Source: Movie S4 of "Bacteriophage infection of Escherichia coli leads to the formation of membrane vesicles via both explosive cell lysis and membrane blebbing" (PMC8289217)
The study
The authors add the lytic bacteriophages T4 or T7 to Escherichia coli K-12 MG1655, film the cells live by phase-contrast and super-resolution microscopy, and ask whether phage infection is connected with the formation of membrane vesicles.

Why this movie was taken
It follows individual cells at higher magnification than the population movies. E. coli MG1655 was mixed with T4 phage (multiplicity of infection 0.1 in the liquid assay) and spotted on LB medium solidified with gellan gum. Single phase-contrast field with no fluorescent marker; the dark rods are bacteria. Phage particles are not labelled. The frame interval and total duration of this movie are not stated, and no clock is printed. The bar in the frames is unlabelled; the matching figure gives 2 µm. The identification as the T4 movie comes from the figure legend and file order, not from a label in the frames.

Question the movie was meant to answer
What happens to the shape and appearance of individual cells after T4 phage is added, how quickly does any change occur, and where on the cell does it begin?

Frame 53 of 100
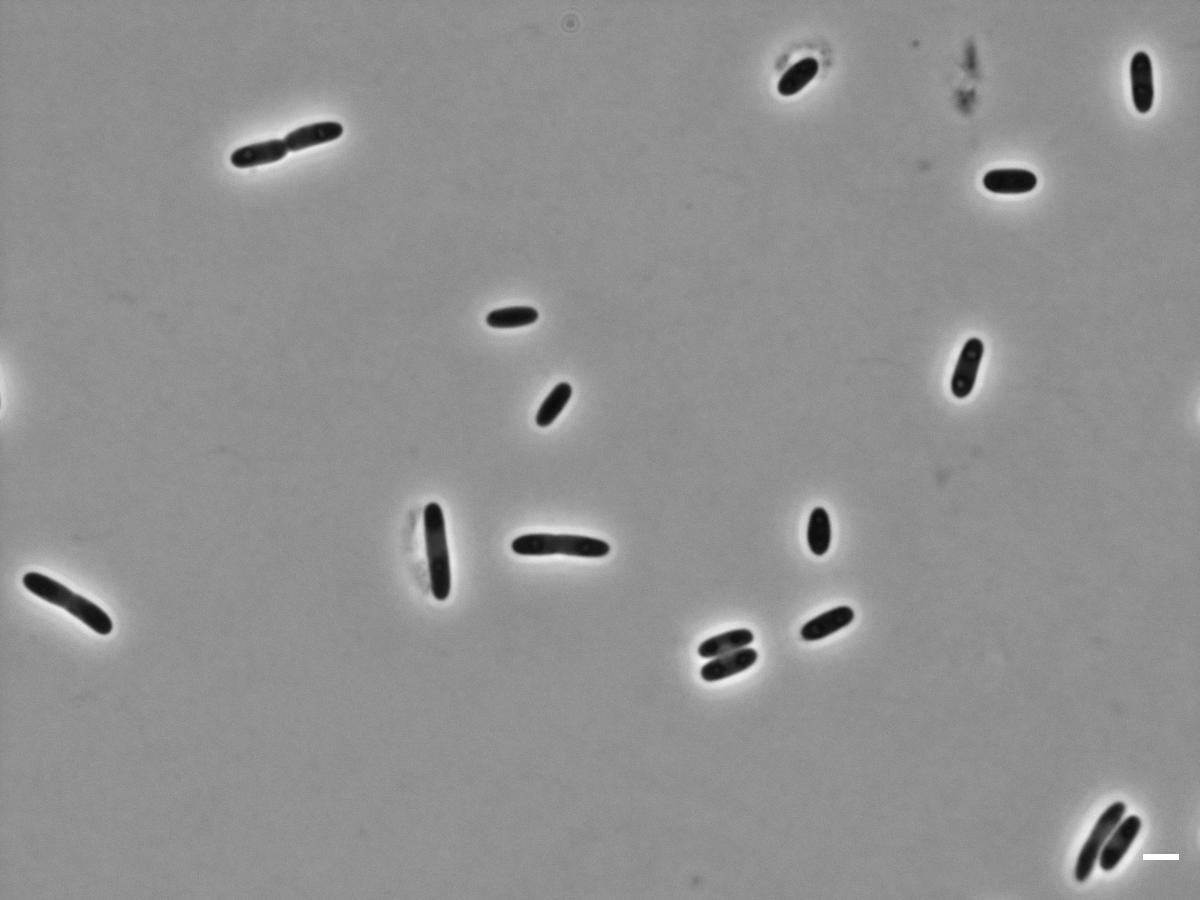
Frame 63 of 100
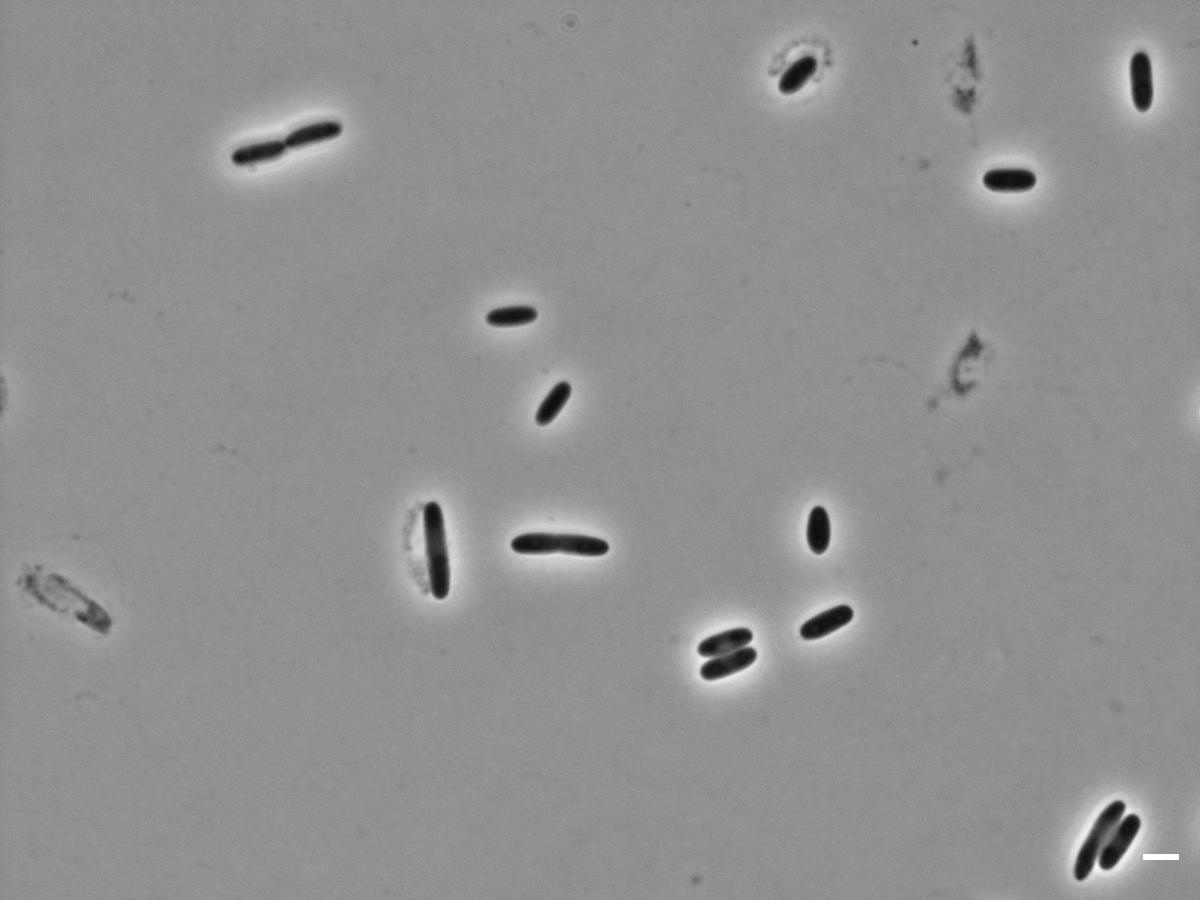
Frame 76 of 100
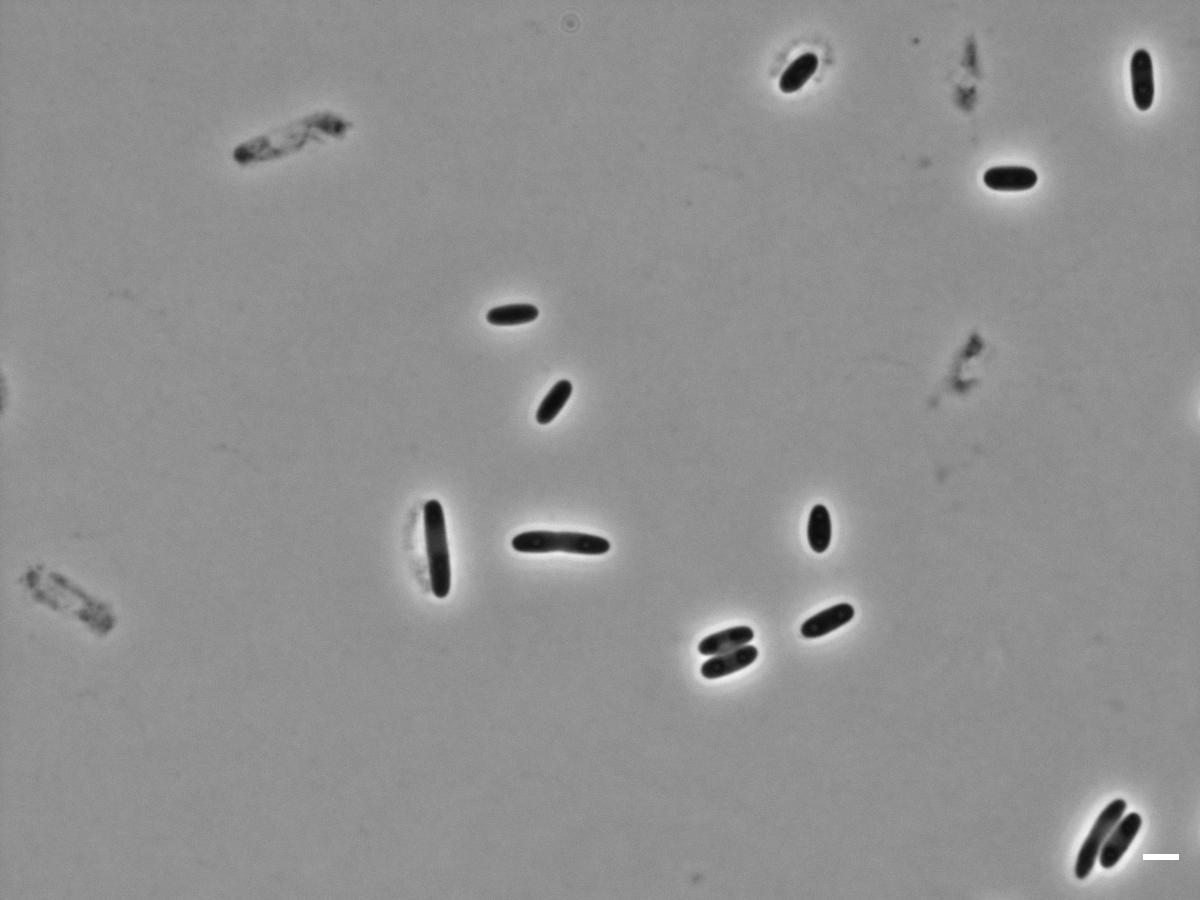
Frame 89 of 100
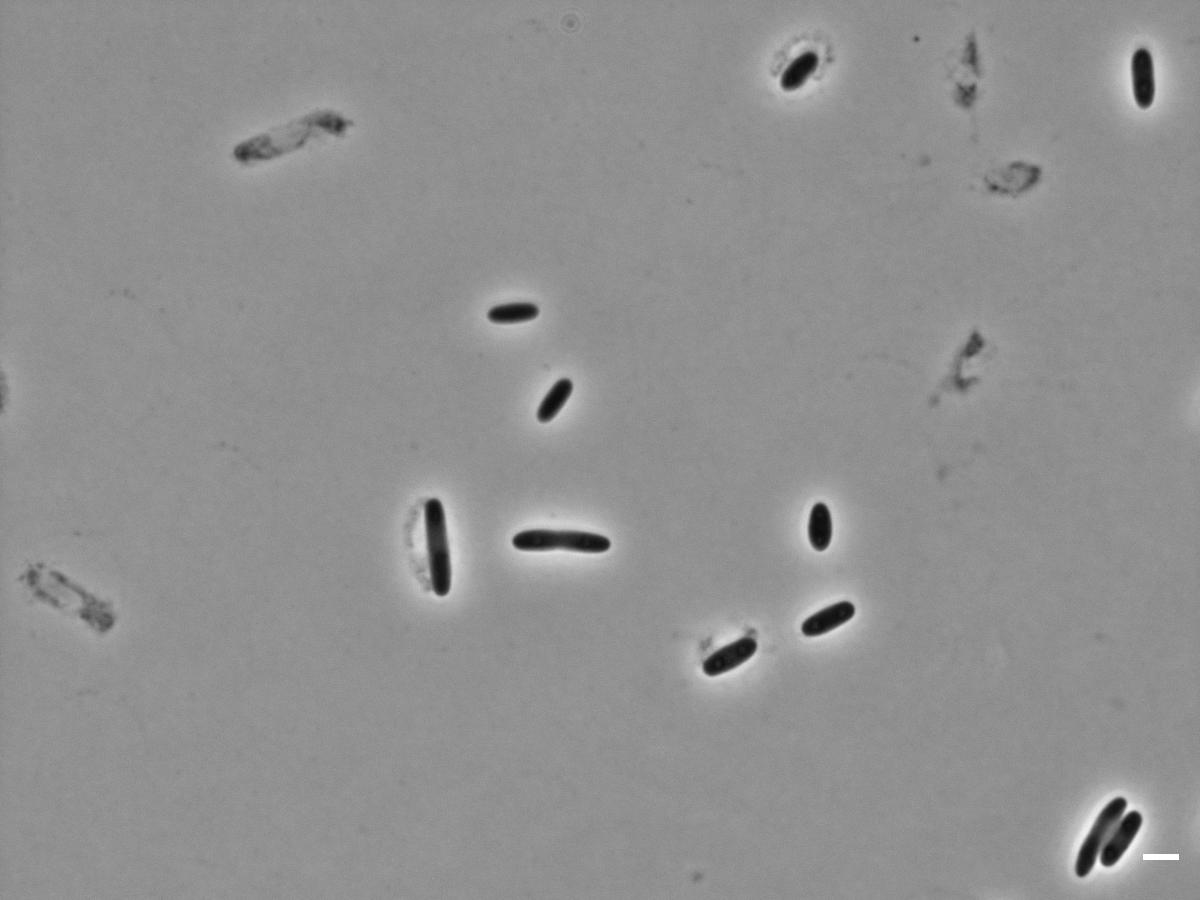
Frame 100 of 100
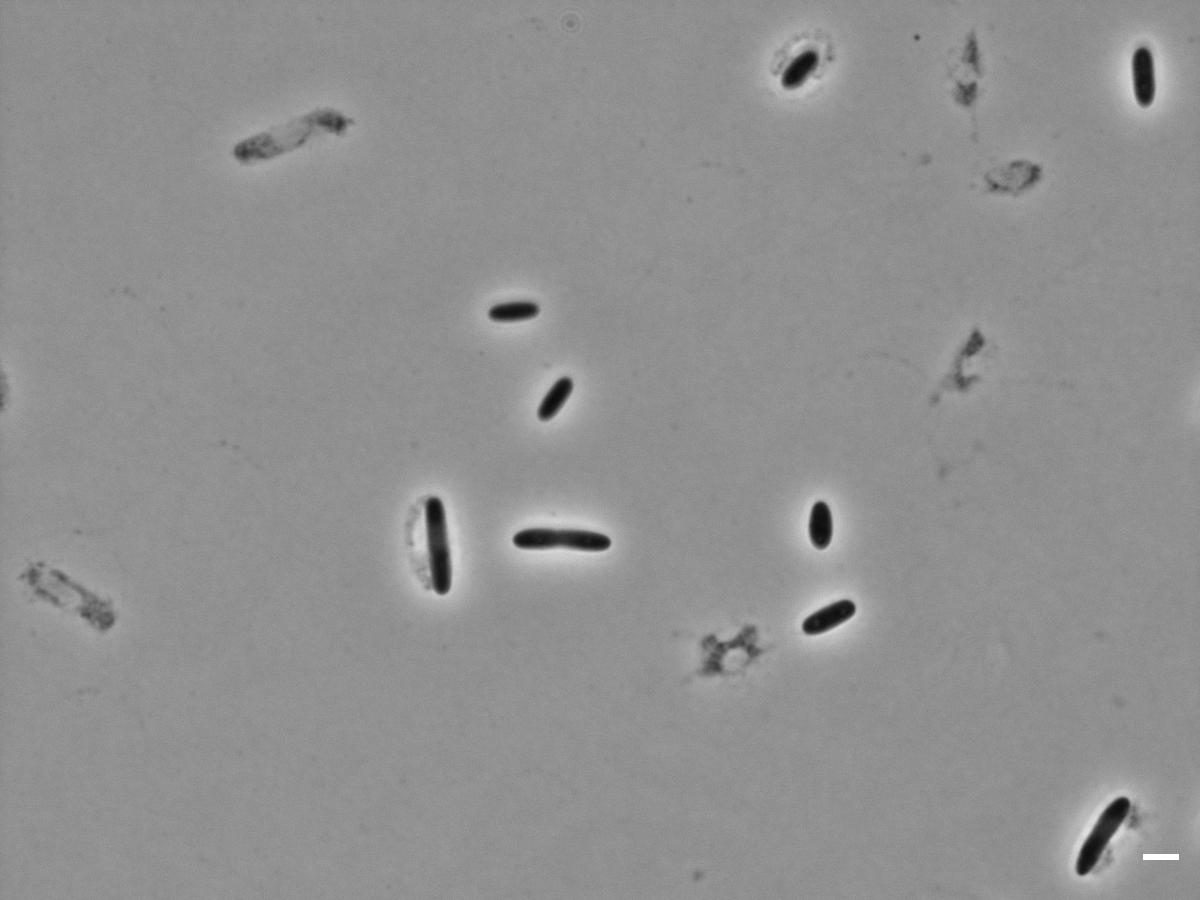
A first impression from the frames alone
Dense cells shorten and widen in the last frame before bursting. Seen (earlier notes, full frame rate): the upper sister shortened and widened in one half at frame 79 and burst by 80. The lower sister shortened from about 3.3 to 2.9 µm, widened by about a quarter at frame 90, and was a ghost at 91. Both were still dark when they deformed, so the wall seems to yield before the contents are lost. Established: T4 endolysin cuts peptidoglycan after the holin triggers. Inference: there is a short-lived state in which the membranes and partly cut wall still hold pressure. Most other cells showed no clear swelling, so the state either lasts less than one frame interval or depends on where the wall is cut. The two sisters deformed differently, one locally and one as a whole oval, which suggests the site or spread of cutting varies between cells.

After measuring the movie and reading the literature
Some phage-infected bacteria round up before bursting
In the last frame before bursting, two of ten phage-infected E. coli cells in this movie became shorter and fatter while still mostly dark, one all over and one mainly in one half, an event the source paper already describes and counts.

First, what could not be tested: wall cutting, internal pressure and membrane leakage. The movie has no label, no lysis mutants, and probably 5 s per frame. The part of the interpretation that can be checked, that shape yields before contents are lost, came out mixed.

The shape change itself is real but uncommon. Of ten lysing cells scored, two show it by eye and one passes a strict test; eight do not. The lower sister was a stable rod until frame 89, an oval in frame 90, and a ghost in 91. Length went from 3.23 to 2.91 µm and width from 1.16 to 1.51 µm. No control cell did this in 600 cell-frames. Focus and tilt cannot produce it. The upper sister shortened from about 3.06 to 2.89 µm and looked rounder in one half, but its halo touches its neighbour and the area of that half did not grow, so the local widening rests on the eye.

The reader said the cells were still dense. Mostly so: about 92% of the lower sister's darkness remained. But its centre paled from grey 39 to 57 in that same frame, against a largest control jump of 8. Dilution or early leakage may therefore accompany the change; their order is hidden.

The best explanation is the known rod-to-oval step of phage lysis, when an endolysin-weakened wall no longer holds the rod. One T4 cell in Movie S5 shortened and widened by about 4% each before its membrane opened. The cause is inferred from established biology, not shown.

The source paper already reports this. It describes rods becoming spherical, usually prolate, before lysis, cites this very movie, illustrates a dark T4 cell rounding at 5-s steps in Fig. 2c and counts the class, 21 of 103 for T4. Its Discussion suggests that holin or endolysin may collect at different sites or amounts. For lambda, PMC10865782 linked polar or uniform shape loss to how endolysin is delivered, and T4 holin with endolysin makes spherical cells in PMC12162936. All five figures were viewed; the others do not bear on this.

What is left is one measured cell and a visual contrast between two sisters. Contact with a neighbour could explain that contrast as well as a difference in cutting. The finding is correct in the main, ordinary, and of low interest.

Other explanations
1. Leakage or dilution starting together with the shape change. For: same-frame paling and 8% darkness loss. Against: most darkness remains. Phase contrast is not linear in mass. About 35%, and compatible with wall loss. It is the reader's own refuting test, partly met.
2. Tilt out of focus: shortens but cannot widen by 25% with nearly constant area. About 3%.
3. Focus shift: too small (control width x1.05 at frame 90; 0 of 600). About 2% for the lower sister, 15% for the upper. It does explain F at 68.
4. Push or contact by the neighbour: the lower sister deformed about 10 frames after its neighbour burst, so not needed there; for the upper sister, contact with the intact cell could decide which part bulges. About 5% and 20%.

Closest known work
Nearest: PMC8289217 (source, opened): same movie, same transition, counted.
PMC10865782 (opened, passages and a Results section): lambda; shape loss begins at poles or apolarly in spanin mutants, while secreted endolysin makes 'the long axis contract, while the short axis expanded uniformly'; ties pattern to endolysin delivery. Differs: lambda, mutants, holin label.
PMC12162936 (opened, passages): T4 holin plus T4 endolysin make spherical cells; cites the source for polar, lateral or spherical T4 lysis. Differs: plasmids, no phage.
PMC8372035 (opened, passages): beta-lactam bulging and lysis; analogy only.
PMC4834629 (seen only as a search result): explosive lysis in Pseudomonas needs an endolysin.
Left as new: only a focus-corrected measurement of one cell, including its same-frame paling, and a visual contrast between two sisters.

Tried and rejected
First crop was off target. Unsplit thresholding merged the sisters at frame 79; replaced by splitting along the bright line, where the right-half area still showed no gain. Threshold 60 lost the upper sister's pale middle and missed the lower sister's widening (width x1.03) because its centre had paled. F at 68 rejected as focus recovery, H at 84 not established. Aspect ratios in S1-S3 cannot resolve a 5-s state. Joint shape test over 600 control cell-frames: none passed.

